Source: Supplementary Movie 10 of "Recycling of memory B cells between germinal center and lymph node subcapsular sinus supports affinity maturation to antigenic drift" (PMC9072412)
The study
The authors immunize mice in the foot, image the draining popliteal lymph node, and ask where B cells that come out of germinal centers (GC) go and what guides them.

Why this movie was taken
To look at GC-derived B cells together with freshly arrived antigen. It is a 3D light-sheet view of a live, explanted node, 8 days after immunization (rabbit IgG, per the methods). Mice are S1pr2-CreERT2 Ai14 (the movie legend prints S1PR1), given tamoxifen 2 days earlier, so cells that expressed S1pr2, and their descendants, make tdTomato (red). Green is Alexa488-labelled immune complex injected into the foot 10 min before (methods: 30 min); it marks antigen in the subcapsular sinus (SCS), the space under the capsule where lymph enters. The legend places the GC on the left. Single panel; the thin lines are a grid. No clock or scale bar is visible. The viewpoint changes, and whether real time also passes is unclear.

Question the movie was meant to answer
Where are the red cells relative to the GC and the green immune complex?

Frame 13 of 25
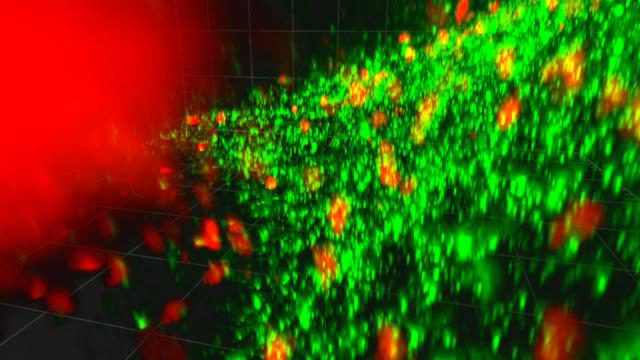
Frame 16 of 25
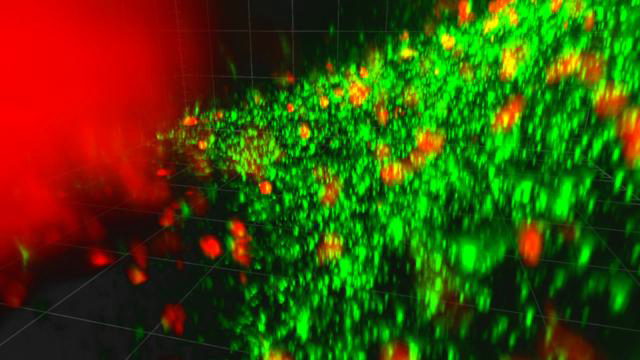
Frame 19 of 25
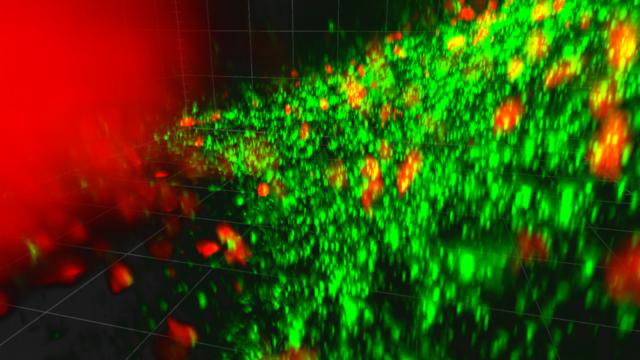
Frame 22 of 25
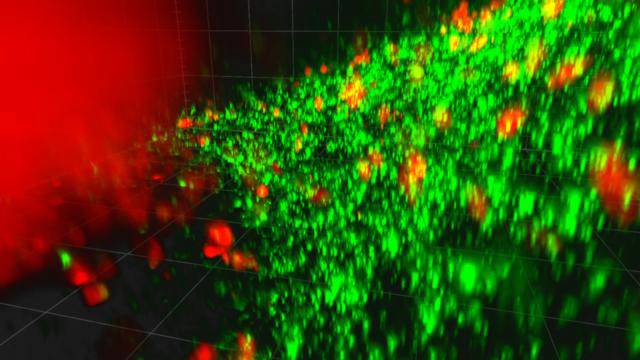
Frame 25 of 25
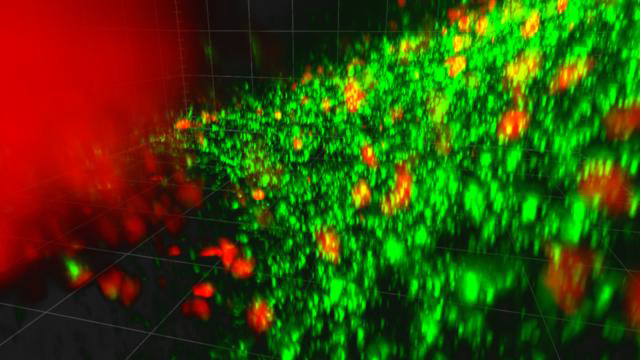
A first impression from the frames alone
Complex-positive, tdTomato-negative body leaves the GC margin and docks on a labelled cell. Frames: a compact body with a pointed outline sits at the GC margin in frames 16-18, advances away from it over frames 19-23, then slows and abuts or overlaps a labelled cell in frames 24-25, where the two signals coincide. Nearby puncta do not move this way. Established: noncognate follicular B cells can ferry immune complexes from sinus macrophages into follicles. Inference: this could be an unlabelled carrier delivering antigen to a GC-derived cell outside the GC. Its heading away from the GC is unexpected for simple one-way delivery. Transfer is not seen.

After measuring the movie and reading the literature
Unlabelled moving antigen speck passes a labelled cell
In one live lymph-node movie, two bright specks of fresh antigen with no detectable red label move at roughly the pace of cells near the germinal-centre edge, and one ends up beside a germinal-centre-derived B cell, but neither true contact nor handing over of antigen is shown.

The first reader saw an antigen-bearing, unlabelled body leave the germinal centre (GC) and dock on a labelled cell. What the claim of delivery most needs, contact in depth and antigen staying on the labelled cell, cannot be tested in this flattened 25-frame view. The docking test that could be run came out weak: a random point nearby stays that close to some red cell 6-16% of the time by a strict two-frame criterion and 37% by a loose four-frame one.

What is seen is narrower. Two green-only bodies move through the antigen-poor zone: one in frames 14-25, another in frames 11-14. One of the two ends beside a labelled cell. The grid is fixed and no frames repeat, so time passes. Body 1 moves 49 px rightward while nearby sinus tissue drifts slightly left; its 16 px downward shift could be drift. Its stop-and-go steps fall in the range of free red cells.

Is it a labelled cell in disguise? Red in the body is within -3 to +10 grey levels of its surroundings in nine of ten frames, against +31 to +111 for green caps on a red cell, though seven of the nine values are slightly positive. Pasting a real red cell beside the body shows that a normal or half-bright cell would stand out in frames 16-18, 20 and 21; a quarter-bright one might not, and frames 19 and 22-25 do not help.

Other details need correcting. Body 1 enters from the image edge, so leaving the GC is not shown. The partner first moves toward the body, then the body closes in. Overlap appears in frame 24 and is gone in 25. The pointed shape is probably optical.

The best reading is a cell with no or dim label carrying IC, about 70% likely. Its type is open: a noncognate follicular B cell, since such cells are known to shuttle IC to follicular dendritic cells; a GC-derived B cell that escaped labelling, since 20-30% of labelled ones carry IC here; or a dendritic cell or macrophage fragment. Free debris, about 17%, is not excluded, because the spot is only half a B cell wide.

The paper prints what appears to be the last frame as Fig. 5g right, with an arrowhead beside this group, but describes only red cells and nearby IC. Movies 7-9 cannot test repetition. This is a small new case of a known kind, and a caution: green beside red at this arrowhead need not be antigen that the red cell collected itself.

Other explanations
1) GC-derived B cell that missed or only weakly shows tdTomato (about 25%, within the 70%). For: 20-30% of labelled GC-derived cells carry extra IC in this paper; labelling by tamoxifen is rarely complete (established knowledge); quarter-bright label not excluded; 7 of 9 red values slightly positive. Against: no marker.
2) Noncognate follicular B cell (about 22%, within the 70%). For: known IC shuttling. Against: naive B cells are low for IC in Fig. 5e, though they are its baseline.
3) Dendritic cell, macrophage or a macrophage fragment on another cell (about 23%, within the 70%). For: very bright compact signal. Against: none decisive; no marker.
4) Free particle or debris moved by flow or pushed by unseen cells (about 17%). For: spot is smaller than a cell. Against: stop-and-go, opposite in x to drift. Not excluded.
5) Trailing part of a normally labelled cell, or channel-timing offset (about 8%). Against: pasted-cell test in 5 frames, and partner distance changing from 75 to 9 px. Frames 19 and 22-25 do not test it.
6) Viewpoint change or drift (under 5%). Against: fixed grid, opposite movements. Could account for the y motion.
7) For the docking part alone: chance nearness in projection, about 65%.

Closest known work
Nearest opened: PMC4914831 (review, passages), citing Phan 2007 and 2009 (originals not opened): SCS macrophages pass IC to noncognate follicular B cells, which shuttle it to follicular dendritic cells. Same: tdTomato-negative cells could carry IC in the follicle. Differs: the target there is the FDC. 
PMC9072412 (opened; source): same scene in Fig. 5g and IC on labelled GC-derived cells; no green-only moving body described.
PMC3365896 (passages opened): lymphocytes with SCS macrophage blebs, thought to arise mainly during preparation; no IC hand-over to B cells.
PMC6413714 (opened; only a reference matched).
PMC6105623, PMC2806835, PMC8850298: abstracts only, general relevance.
Left as new: only that 2 green-only moving bodies can be seen in this movie, 1 ending beside a GC-derived cell. The search covers openly licensed titles and abstracts only.

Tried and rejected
Drift or viewpoint change as cause of the x motion (rejected). Apparent departure from GC dimming or shrinkage (rejected: red edge on rows 255-265 stays or moves outward by frames 21-25). Normal or half-bright label hidden under haze (rejected in frames 16-18, 20, 21; not in 19 or 22-25; dim label not rejected). Pointed shape as a polarised cell (not supported: same tilt as neighbours, n=5). Docking as more than chance (not supported: 6-37% depending on criterion). Local block matching of sinus puncta was too noisy in several blocks, so regional correlation was used. Physical speed not computed: no clock or scale.

